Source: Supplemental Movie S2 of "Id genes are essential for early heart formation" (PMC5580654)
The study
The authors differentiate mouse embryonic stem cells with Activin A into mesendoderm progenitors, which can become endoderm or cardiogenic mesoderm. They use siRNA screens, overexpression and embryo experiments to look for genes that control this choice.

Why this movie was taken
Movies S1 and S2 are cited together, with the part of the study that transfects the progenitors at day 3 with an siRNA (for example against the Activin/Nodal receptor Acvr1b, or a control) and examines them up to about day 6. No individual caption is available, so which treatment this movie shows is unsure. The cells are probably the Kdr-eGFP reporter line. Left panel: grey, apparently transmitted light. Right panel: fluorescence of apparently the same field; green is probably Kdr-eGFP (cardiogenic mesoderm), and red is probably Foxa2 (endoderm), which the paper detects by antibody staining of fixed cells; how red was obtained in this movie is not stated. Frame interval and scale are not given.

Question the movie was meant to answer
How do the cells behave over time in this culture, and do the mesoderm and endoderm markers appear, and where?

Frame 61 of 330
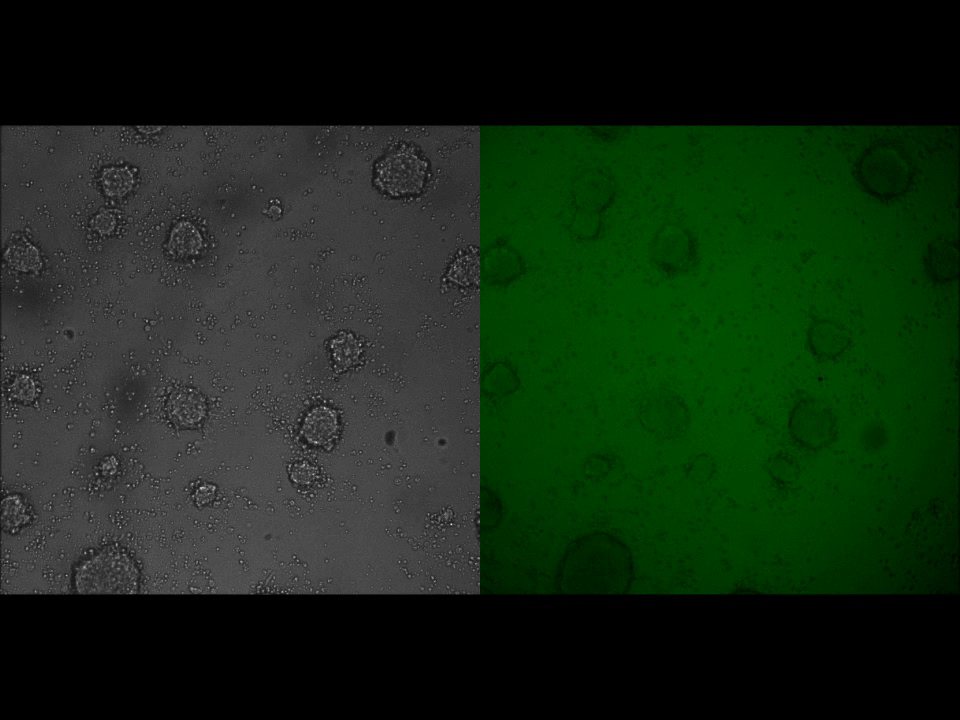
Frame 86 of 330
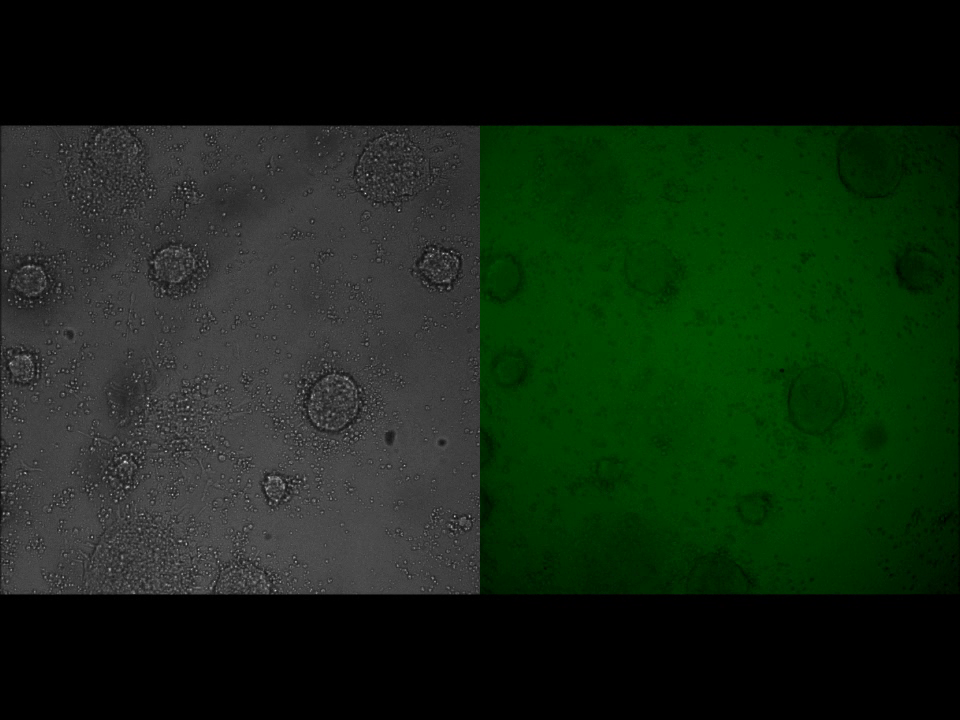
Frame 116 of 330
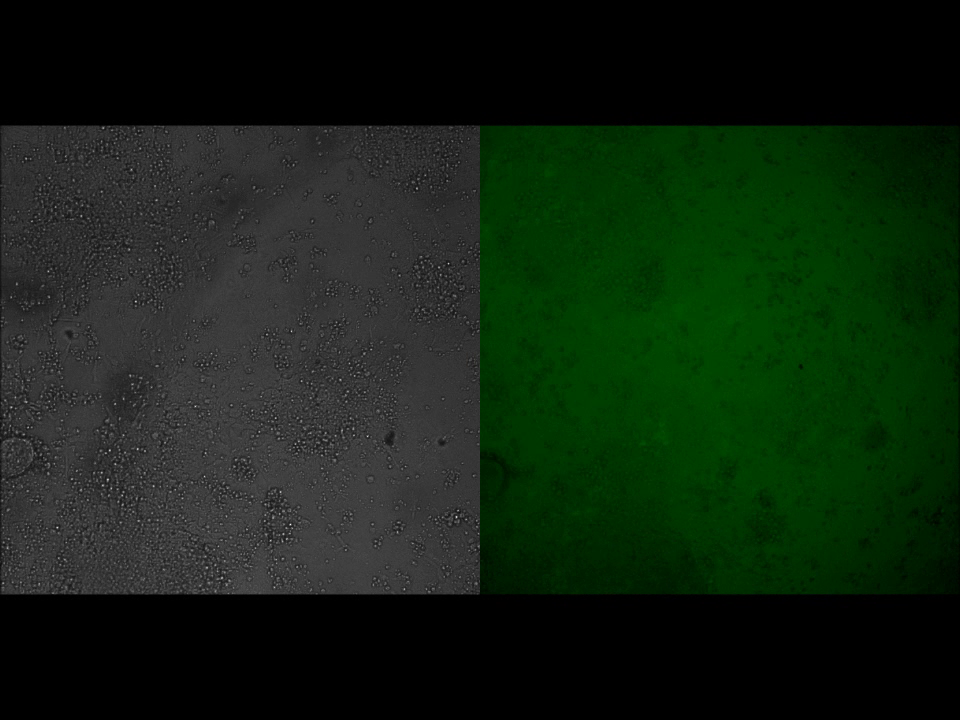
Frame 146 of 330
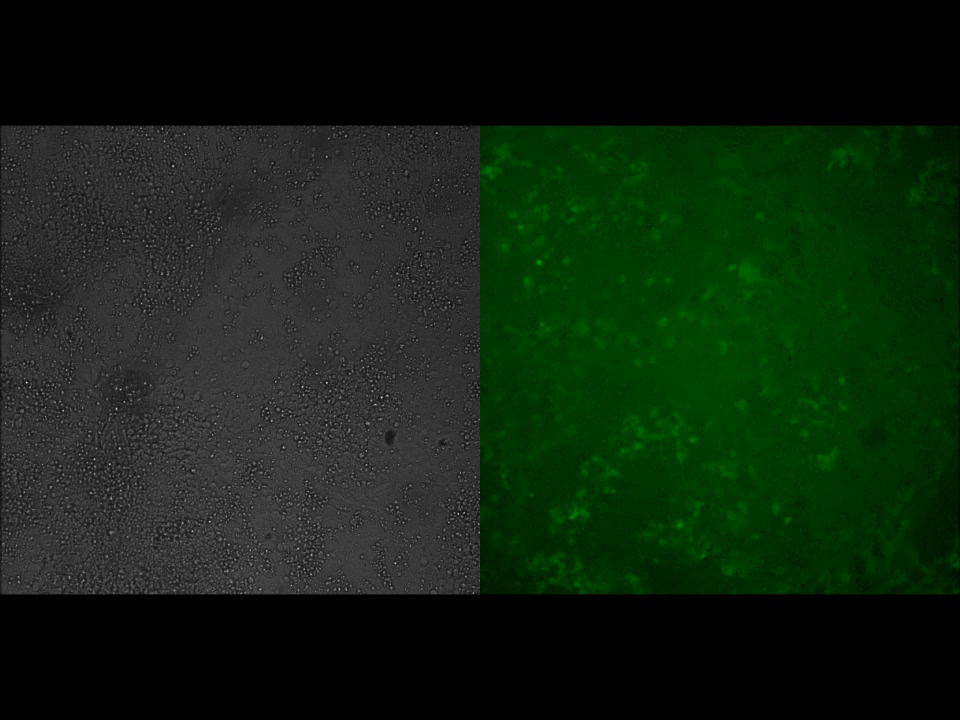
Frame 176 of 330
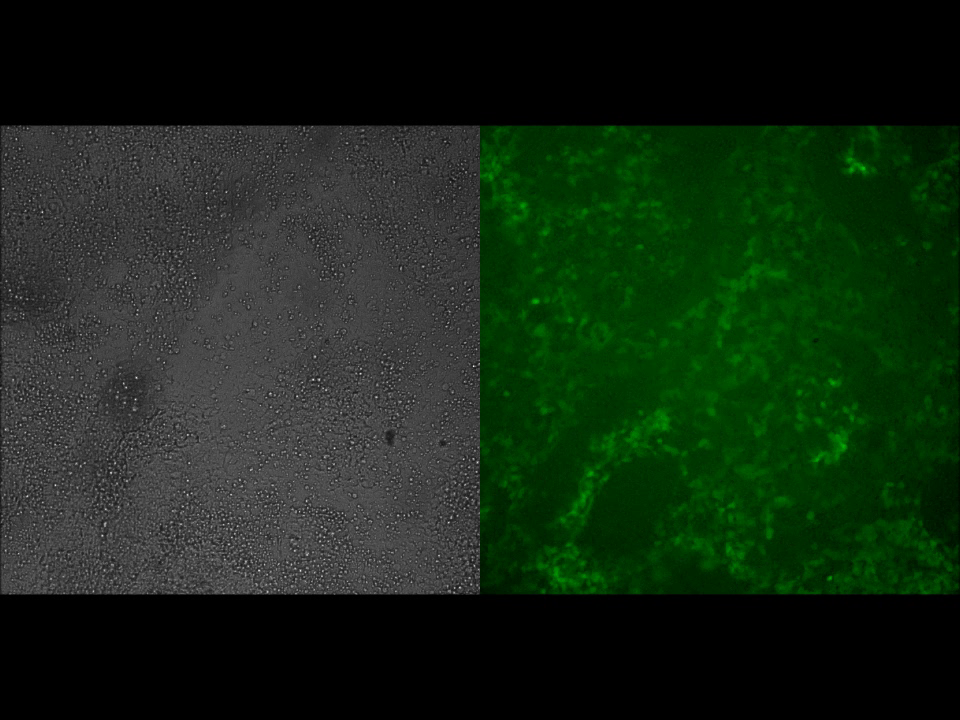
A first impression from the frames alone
Footprints of fused aggregates seem to prefigure the later endoderm islands. Seen: by eye, most large aggregates flattened at or near places later covered by a Foxa2 island. The upper-right and right-edge aggregates lie under the upper-right island. The upper-left pair and the upper-central aggregate lie under the upper island. The two left-edge aggregates lie under or beside the two left-edge islands, and the large lower fused aggregate under the lower-central island. The central-right aggregate matches less well, landing among or beside the ragged right-hand islands. Known: endoderm needs stronger or longer Nodal/Activin signalling, and dense, cohesive tissue can retain secreted Nodal and E-cadherin. Inference: fate territory may be inherited from the aggregate, with its core becoming endoderm and cells in the spaces between aggregates becoming mesoderm. The pattern would then be set partly before any reporter is visible. Caution: Foxa2 covers about two fifths of the field, so some matches are expected by chance, and sheet cells move after landing.

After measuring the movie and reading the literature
Landed cell clumps partly foreshadow later endoderm islands
In one filmed dish, 12 of 17 places where floating stem-cell clumps settled later became mostly endoderm (about 6 expected by chance), but 5 did not, clump centres were no more endodermal than rims, and no cells were traced, so the cause is untested.

What could not be tested comes first. No cell was labelled, only about 47 distinct time points exist, and there is one field of this condition. So inheritance of fate and its mechanism remain untested.

Mouse mesendoderm progenitors, dissociated and replated at day 3, gather into drifting aggregates, fuse, and flatten between about frames 66 and 120. Kdr-green mesoderm then appears, and one fixed image shows Foxa2 islands. The first reader proposed that landing sites foreshadow the islands.

The fixed image matches the last live green image to within three pixels. Of 17 hand-drawn footprints, 12 became mostly Foxa2, against about 6 in shifted fields (p=0.002); of the 12 large ones, 8 against about 4 (p=0.015). Those circles were drawn with Foxa2 known, but automatic masks, which did not use it, agree: 0.65-0.69 Foxa2 at frames 76-91 against 0.39 for the field. Drifting aggregates already scored 0.49-0.58, and later small masks were unstable.

It is a tendency, not a rule. Five of 17 failed: the first upper-left aggregate, a second lower-left-edge one, the middle, the central-right, and a small late one beside an island. The middle one, not on the reader's list, tended to turn Kdr-green early, but marginally (p=0.063 at frame 126, 0.026 at 156). By frame 156 green was commoner inside footprints than outside (p=0.007), so mesoderm did not come only from the gaps. Cores and rims were equally Foxa2 (0.61 and 0.62, p=0.97). The idea that aggregates are all-or-none units also found no support: 11 extreme footprints against 10.0 expected (p=0.40).

Density explains part. Sparse ground outside footprints was 0.27 Foxa2. Within covered ground, automatic footprints still exceeded the rest, 0.65 against 0.40 (p=0.002); the weakest version, hand circles at frame 131, gave p=0.062. In S1, probably the control, aggregate sites had brighter Foxa2 even after matching for final texture (p 0.005-0.023), but Foxa2 is everywhere there. Cohesion is a plausible cause; density and uneven knockdown remain open.

In the passages read and in Figures 1, 2 and 4, the paper shows day-6 stills and total Kdr, with no link to aggregates. The nearest work I opened derives endoderm from cohesive islands inside gastruloids. A human-colony study instead finds SOX17 absent from densely packed cells. What is left as new is a footprint-to-island association in one field, which needs many fields and dye-labelled aggregates.

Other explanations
1. Density only: thick tissue favours endoderm or looks brighter (0.3, overlaps the main reading). For: sparse ground outside footprints is 0.27 Foxa2; S1 red follows texture, r=0.59. Against: excess survives within covered area (p=0.002-0.062) and after texture matching in S1. Texture is an imperfect measure of thickness, so not excluded.
2. Uneven siRNA delivery between aggregates (0.2, inference). Reverse transfection of dissociated cells predicts mosaicism rather than whole-aggregate escape. No test possible.
3. Later sorting makes islands independent of landing (0.15). For: Kdr holes shift and sharpen in frames 145-234. Against: overlap above chance.
4. Chance or misregistration (0.05): registration excluded; few independent islands in one field, so chance not fully excluded.
5. Core endoderm, rim mesoderm (0.05): no gradient.
6. Landing time decides: no trend, Spearman 0.10, p=0.69.

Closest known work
Nearest: PMC9033300 (opened at passages), gastruloids: E-cadherin islands surrounded by T-Bra cells become Foxa2/Sox17 endoderm. Same: endoderm from cohesive islands. Different: within one suspended aggregate, no landing footprint, no Kdr. What is left as new is only the spatial link between landing sites and later islands in this plated assay.
PMC8277579 (opened at passages): endoderm stays epithelial and Foxa2 suppresses EMT; no aggregate history.
PMC11771848 (opened at passages): live Foxa2 reporter in Activin-treated mouse colonies, no centre or edge bias; agrees with our missing core-rim gradient.
PMC5155150 (opened at passages): bulk cell density shifts endoderm v precardiac mesoderm; culture-wide, human.
PMC10064534 (opened at passages): human colonies; endoderm at migrating edges and SOX17 absent from densely packed cells, which is opposite in direction to a density rule.
PMC3372479 (opened at passages): embryoid-body endoderm; no footprint test in the passages read.

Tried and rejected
All-or-none aggregates: 11 v 10.0, p=0.40. Landing time: p=0.69; aggregate size: Spearman -0.33, p=0.19. Grouped by landing, footprints landing at or after frame 90 score 0.69 (p<0.001) and earlier ones 0.49 (p=0.30), but the trend test gives no support. Core-to-rim: p=0.97. Edge bias: Foxa2 0.41-0.45 within 120 px of the edge, 0.15 at the centre; edge-preserving null still p=0.002. Shadow masks: vignetted, p 0.02-0.22. Early frames are not a clean negative, 0.49-0.58. Misregistration rejected. Many overlapping tests were run without multiple-test correction. First frame script failed and was rerun.

